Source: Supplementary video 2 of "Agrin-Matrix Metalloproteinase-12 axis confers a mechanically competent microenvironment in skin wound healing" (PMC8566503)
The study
The authors deplete Agrin with siRNA, or add a recombinant Agrin fragment, in skin cells, skin explants and mouse wounds, and examine migration and cell mechanics.

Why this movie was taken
It is the Agrin-knockdown condition of a collective migration assay; companion movies show control siRNA cells and knockdown cells given the fragment. HaCaT cells (human keratinocyte line) were grown around a hydrogel block on a fibronectin-coated silicone film; removing the block leaves a cell-free gap, here the upper part of the frame, with the cell sheet below. Single panel: grey is phase contrast, with no fluorescent marker shown; green arrows are local velocity vectors from particle image velocimetry (PIV). The methods give one image every 10 min over 24 h, but no clock is printed and the period covered by this file is not stated. Axes are labelled in µm (about 3400 by 4000), but cells look very large on that scale, so treat it with caution.

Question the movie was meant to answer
How do cells in an Agrin-depleted sheet move next to a gap, and how are their speeds and directions arranged across the sheet?

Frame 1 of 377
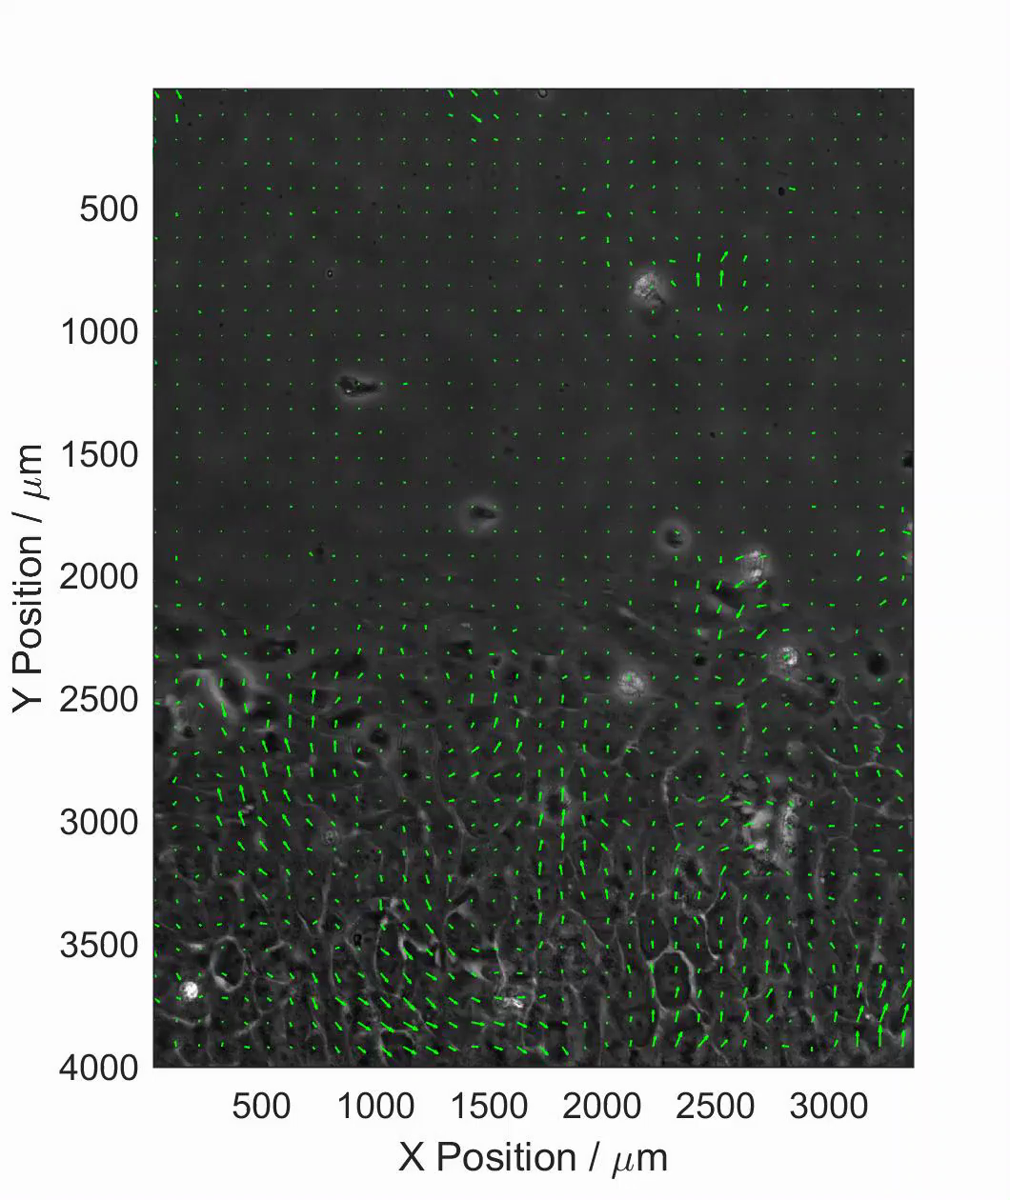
This is a sheet of human keratinocytes facing newly exposed, fibronectin-coated silicone. In keratinocyte sheets generally, cells at a free edge extend lamellipodia and grip fibronectin through integrins, while actomyosin contraction transmitted across cadherin junctions and desmosomes lets rows behind them move in the same direction. Agrin is a heparan sulphate proteoglycan of the matrix, known from other work to engage integrin and dystroglycan receptors and to influence adhesion and mechanosensing. Its depletion here probes whether the sheet can still generate and coordinate that force.

The sheet already has a front-to-rear organisation. Cells at the margin are spread so thin that they barely show in phase contrast, whereas deeper cells are packed more tightly, with refractile borders. Motion is patchy: groups several rows back on the left and near the centre head toward the gap, a deep left-central group moves sideways and slightly away from it, and much of the margin hardly moves. The cells therefore move together locally but share no sheet-wide direction. One velocity field cannot show whether this reflects Agrin loss or simply an early stage, before edge cues have spread inward. The few cells in the gap are isolated, probably loosely attached, and the arrows over bare substrate are probably tracking noise.

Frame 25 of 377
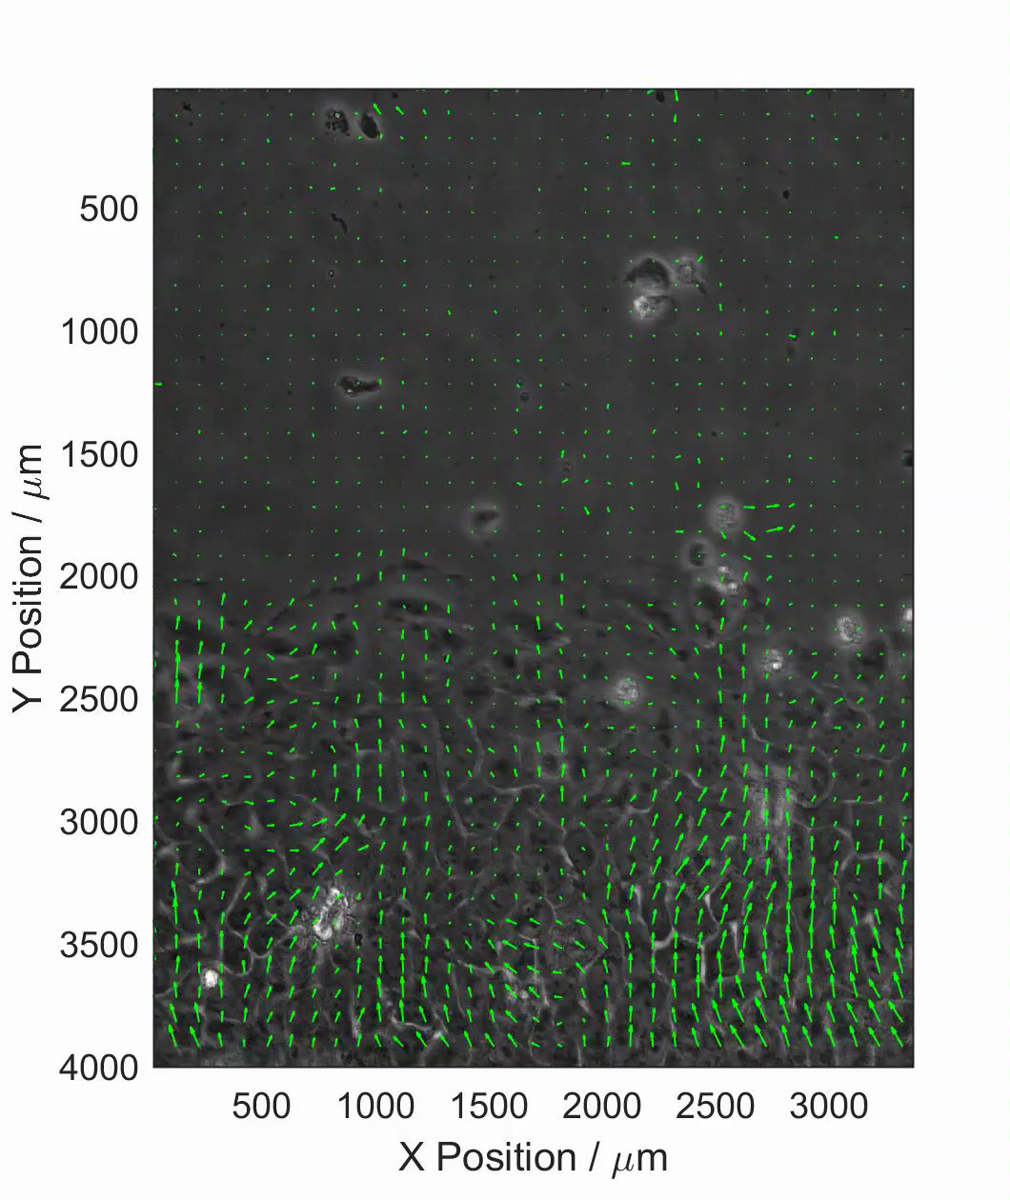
The sheet is turning more of its motion toward the gap, but through shifting local groups rather than a steady advance from the edge. Cells in the front half on the left and centre first moved gapward together, while a deep band streamed sideways. That front group has since slowed, the sideways stream is gone, and the deep right-hand cells now move fastest, mostly toward the gap. The margin has gained only a little ground, as a thin, shallow bulge left of centre.

These Agrin-depleted cells can therefore still orient and move with neighbours, which favours the early-stage explanation for some of the initial disorder. Their coordination is short-lived, however, and fast rear cells behind slow ones suggest that pull from the edge is not the only drive; crowding at the back probably contributes. Thin marginal cells give PIV little contrast, so their speed may be underestimated. Without the control, none of this can be assigned to Agrin loss.

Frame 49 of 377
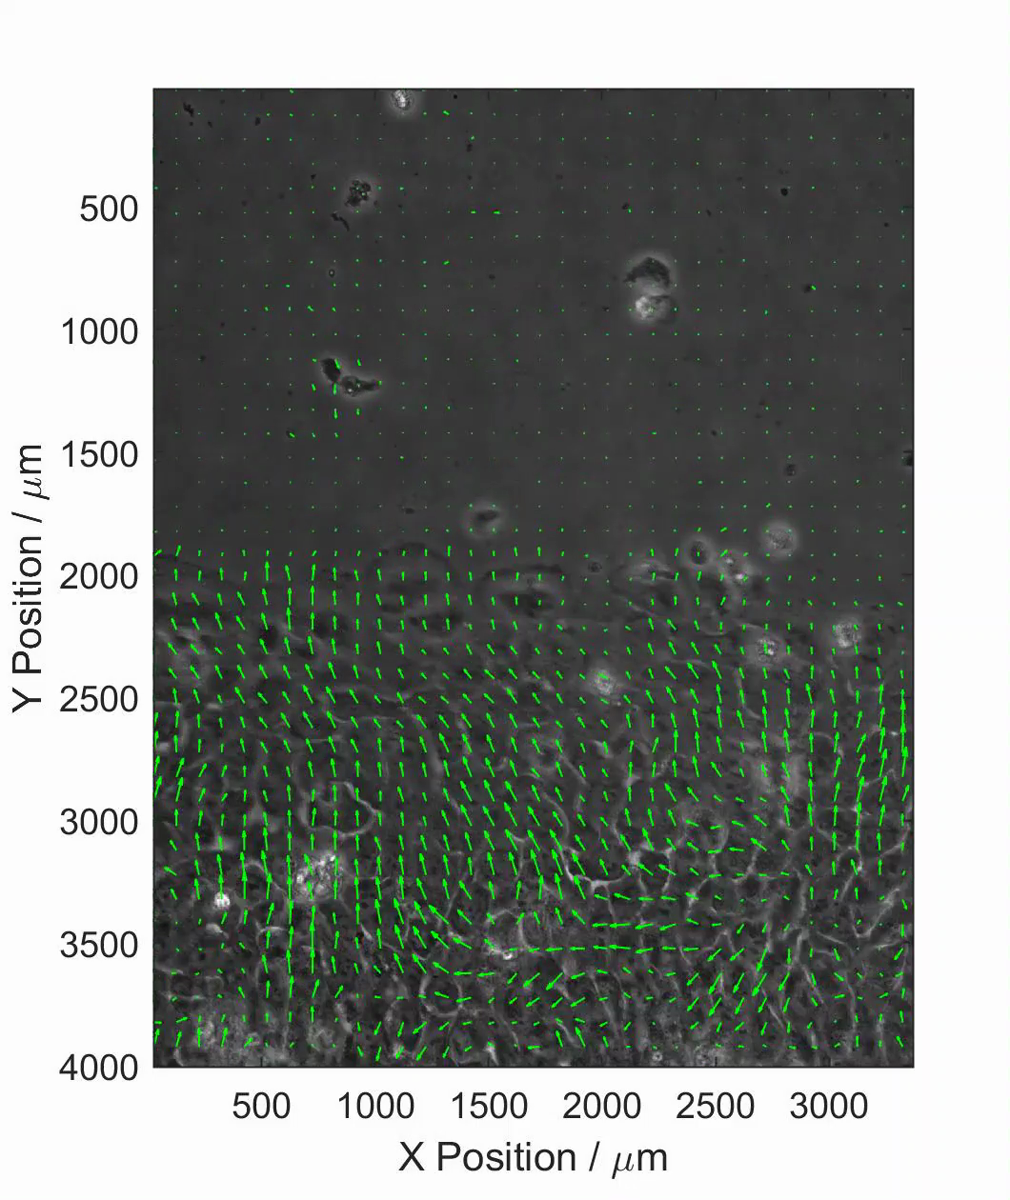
The front half of the sheet now advances as one unit. Gapward motion first spread through the left and central rows while the deep right was still streaming forward, and now joins most cells from the margin to mid-depth. The thin edge has gained ground on the left and centre and lags on the right. Agrin-depleted keratinocytes can therefore align over many cell widths, so their coordination is broader than my last note suggested. Junctional tension probably helps spread a common polarity, as in other epithelia.

The rear has probably not uncoupled from this flow. The deep right arrows turn sideways or partly back, but the cell borders I can match there still shift gapward, by close to a cell width at this step and faster than the front rows. Cells that move so far are easily lost by PIV, so the apparent swirl is most likely failed tracking; the deep centre is too blurred to decide. A rear that outruns the front keeps crowding or pushing from behind in play as a drive, alongside any pull from the edge. Depletion has thus not abolished forceful, sheet-deep movement.

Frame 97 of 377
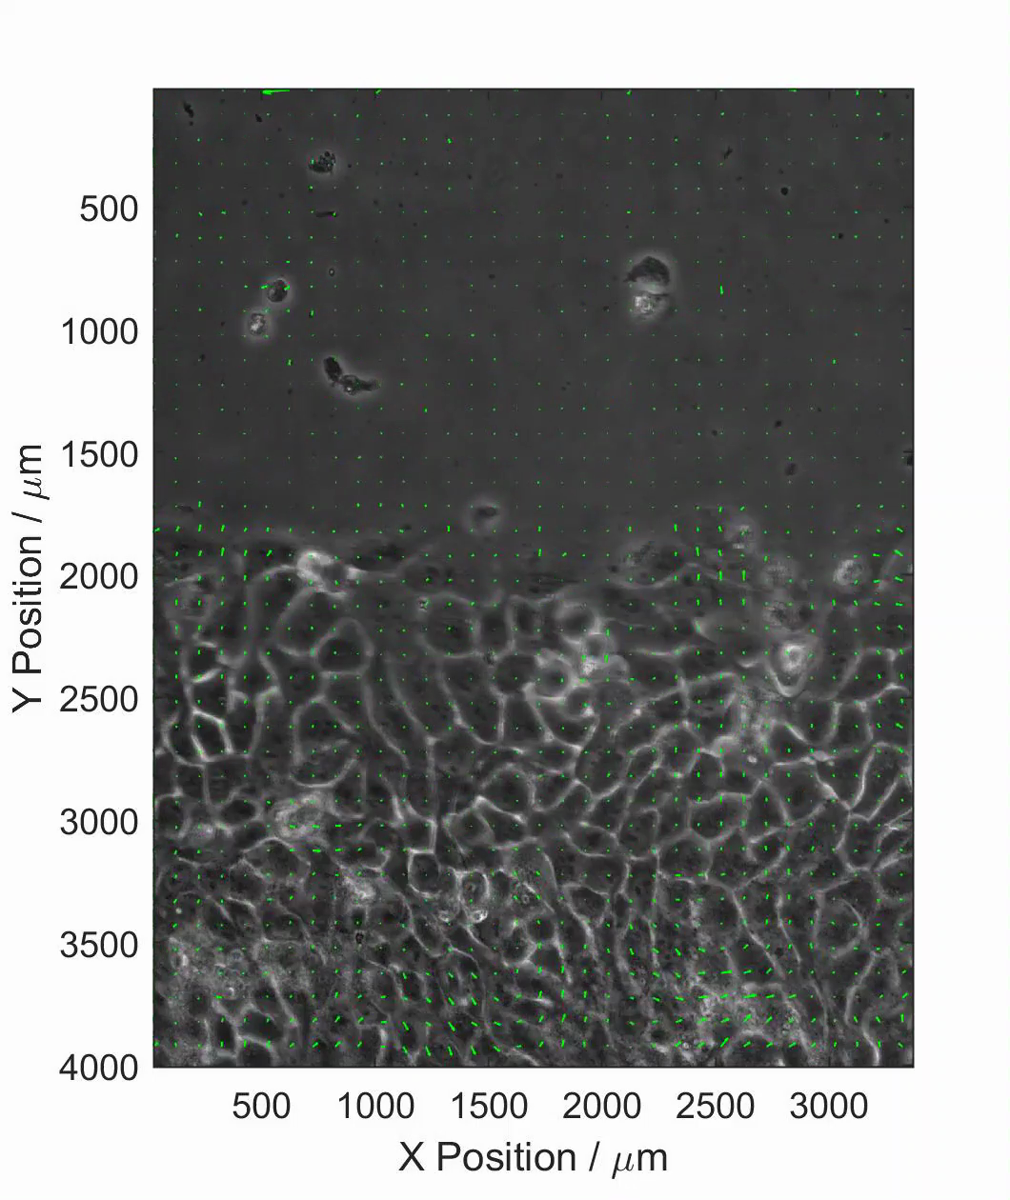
The sheet surges once as a whole and then stalls. Cells from the rear to the margin move gapward together, so the rows are still coupled at the height of the advance. Motion then died first in the centre, lingered on the left and far right, and has now fallen to a small fraction of the surge, with short, disordered movements at the back. Bright cell clusters deep in the sheet nearly hold their places, confirming a real stall. The margin gained a little ground, including on the lagging right.

Borders have become sharp and refractile, giving a cobblestone pattern, probably because cells are less flattened and their cortical or junctional tension has risen, though a focus shift could contribute. The front cells remain broad beside open substrate, so crowding alone explains the stall poorly. Weak traction after Agrin loss is possible, but so is a sheet-wide disturbance. Several cells rounded up; some now sit among smaller, clustered outlines, suggesting division.

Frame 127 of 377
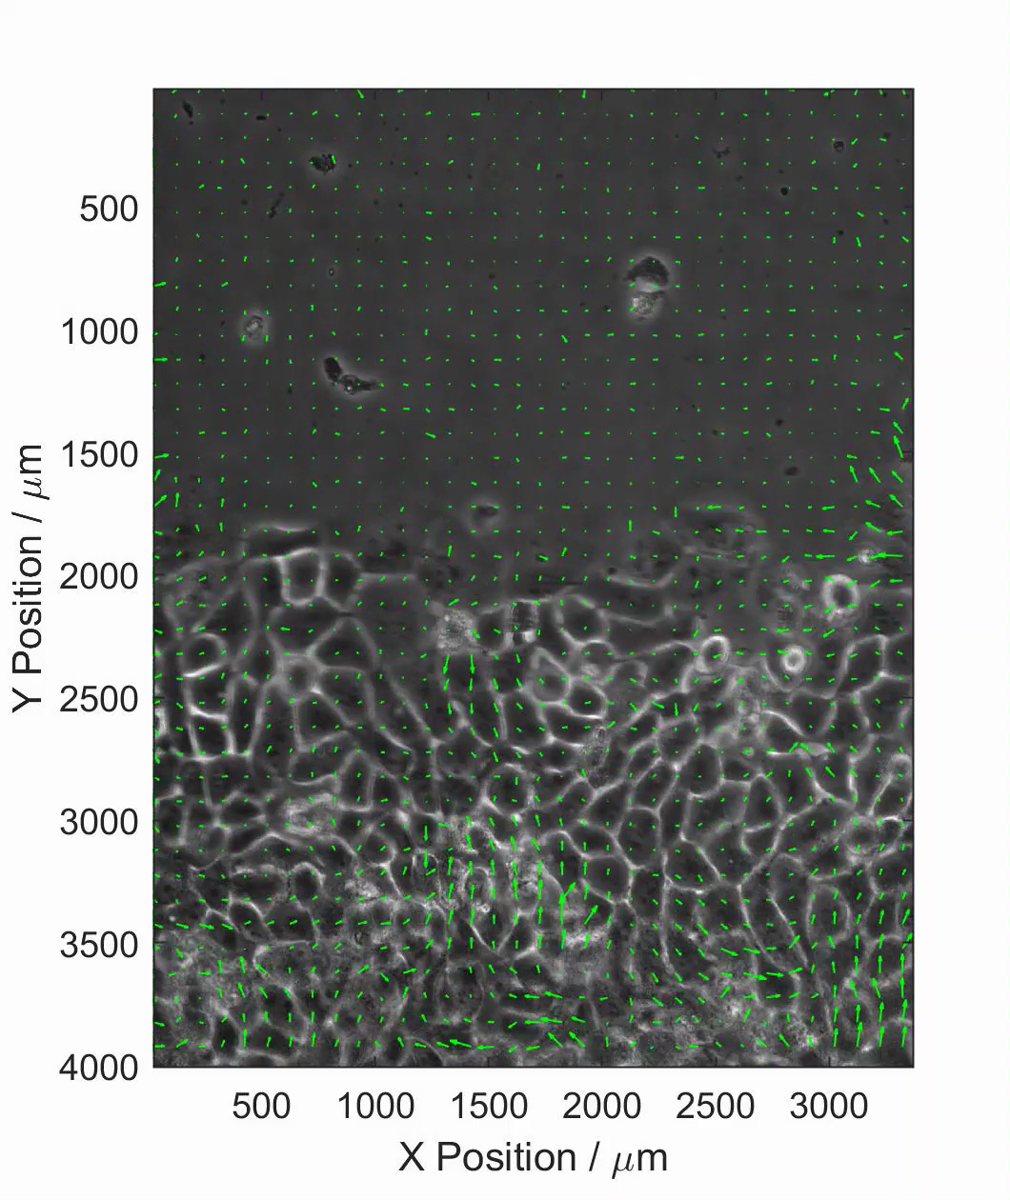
The stall persists: the rear of the sheet keeps shifting slowly while most of the front stays nearly still. Cells move between images by only about a fifth of their distance during the surge, no more than at the start of the stall, although the arrows are now drawn longer for the same displacement. Motile capacity therefore persists after Agrin knockdown, but at low pace and with poor alignment. Deep cells first circulated and diverged, then streamed sideways as a band. Now a deep central group and the far right head gapward while cells between them move sideways. These flows fade before the front rows, and the visible margin gains almost nothing.

Rear cells are probably exchanging places and shearing past one another instead of passing forward force to the edge. Weak traction or unstable polarity in the front cells after Agrin loss could explain this, but swirling also occurs in normal crowded sheets.

A rounded cell near the left margin has given way to two adjoining cells, probably a division. In the central front, arrows briefly turn gapward and then rearward as cells become rounded and granular, so PIV there may partly be reading shape change; early cell damage would look the same.

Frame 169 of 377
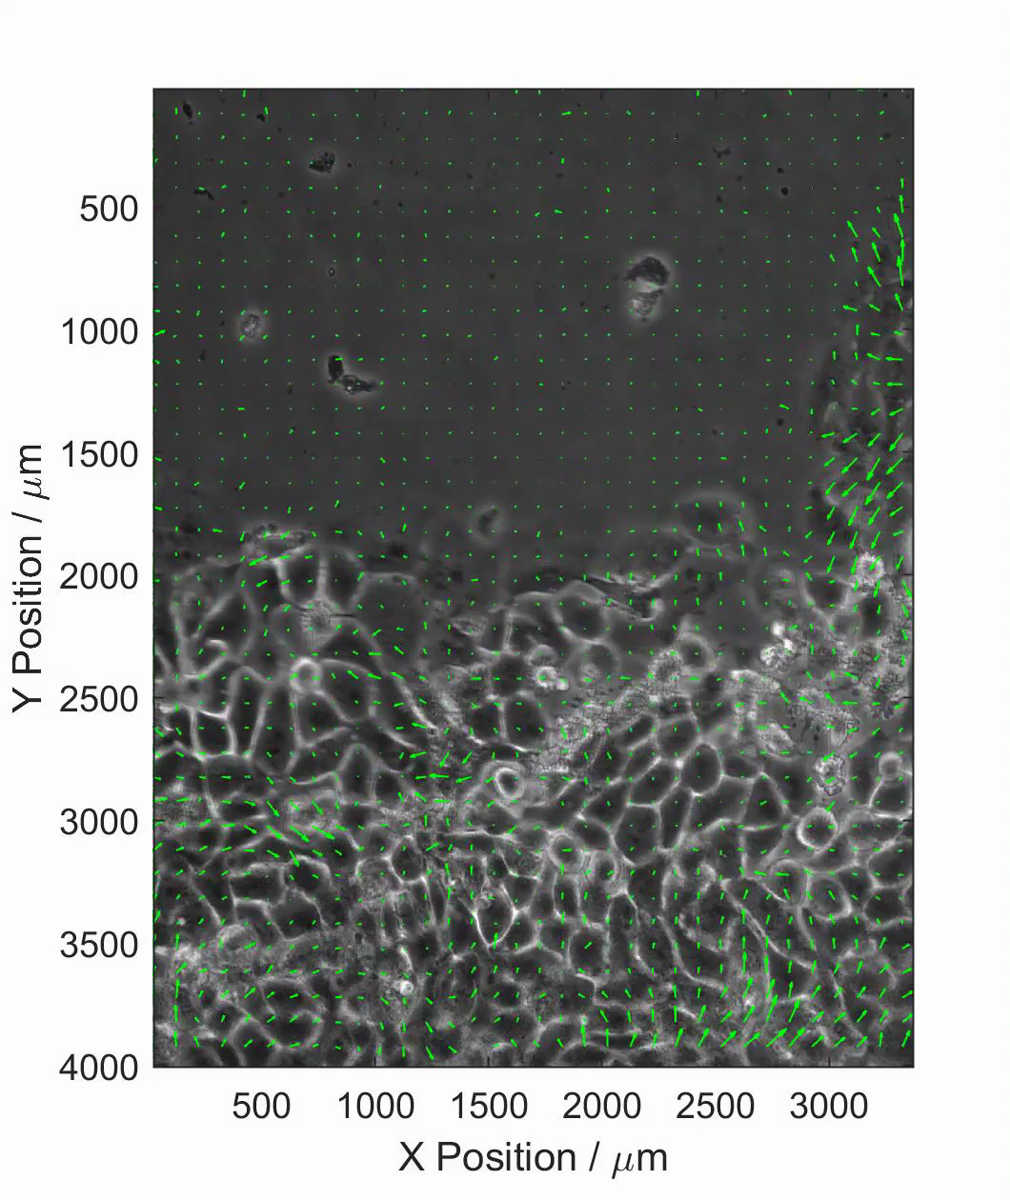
A thin-edged tongue of keratinocytes enters the gap from beyond the right flank, while the original margin stays nearly stationary. It first appears as a narrow strip, then widens quickly: early vectors point mainly sideways into the gap, and later they fan out, away from the old sheet at its far end and back toward it nearest the old sheet. The cells probably belong to a neighbouring part of the colony that surrounded the block, spreading onto free fibronectin. Agrin-depleted cells can thus still invade together, though not uniformly. The coherent arrows along this flank at frame 127 were probably an early sign, not the noise I assumed for bare substrate.

The rear streams again, sideways and then more gapward on the deep right, but this fades before the front rows. Near the right margin, cells become rounded and granular and one breaks into bright fragments, suggesting death; weakened adhesion there is possible. A diagonal granular band in the central front could be ruffling or cells overlapping.

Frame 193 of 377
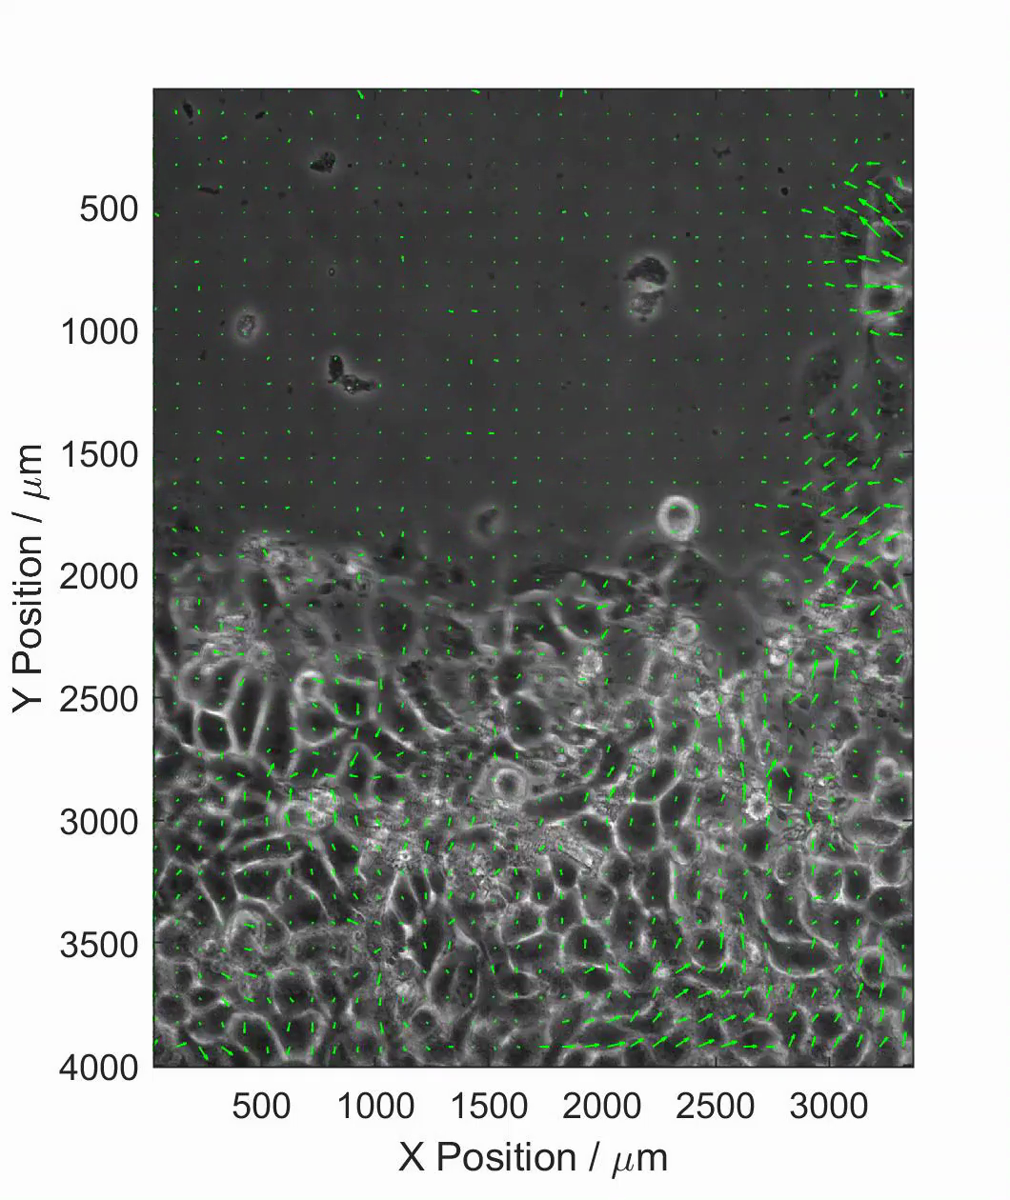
The forward flow on the right of the sheet now reaches the front. The deep right cells first kept streaming gapward and sideways, with their largest displacements since the stall began. Then gapward motion spread through the rows ahead of them, almost to the margin, while the rearmost cells turned mostly sideways. My statement that rear flow fades before the front no longer holds here. Moderate, aligned speeds suggest junctional coupling has recovered locally, though front cells loosening and making room would also let rear cells advance. The left and centre advance little, and the main margin gains little.

The front rows on the left are meanwhile breaking down. Several broad, sharp-bordered cells there, close to the margin, collapse into small bright granular bodies and leave flat, faintly outlined patches where they had spread. That sequence favours death or detachment over ruffling, although no death marker is present. Front cells on the right also look granular, where overlap or weakened adhesion remains possible.

The flanking tongue paused, then moved sideways into the gap again at its far end and next to the old sheet. Refractile borders now appear at its far end, so a more cohesive layer is probably following the thin edge.

A bright, rounded cell at the margin, where a flatter cell had sat nearby, could be dividing or detaching.

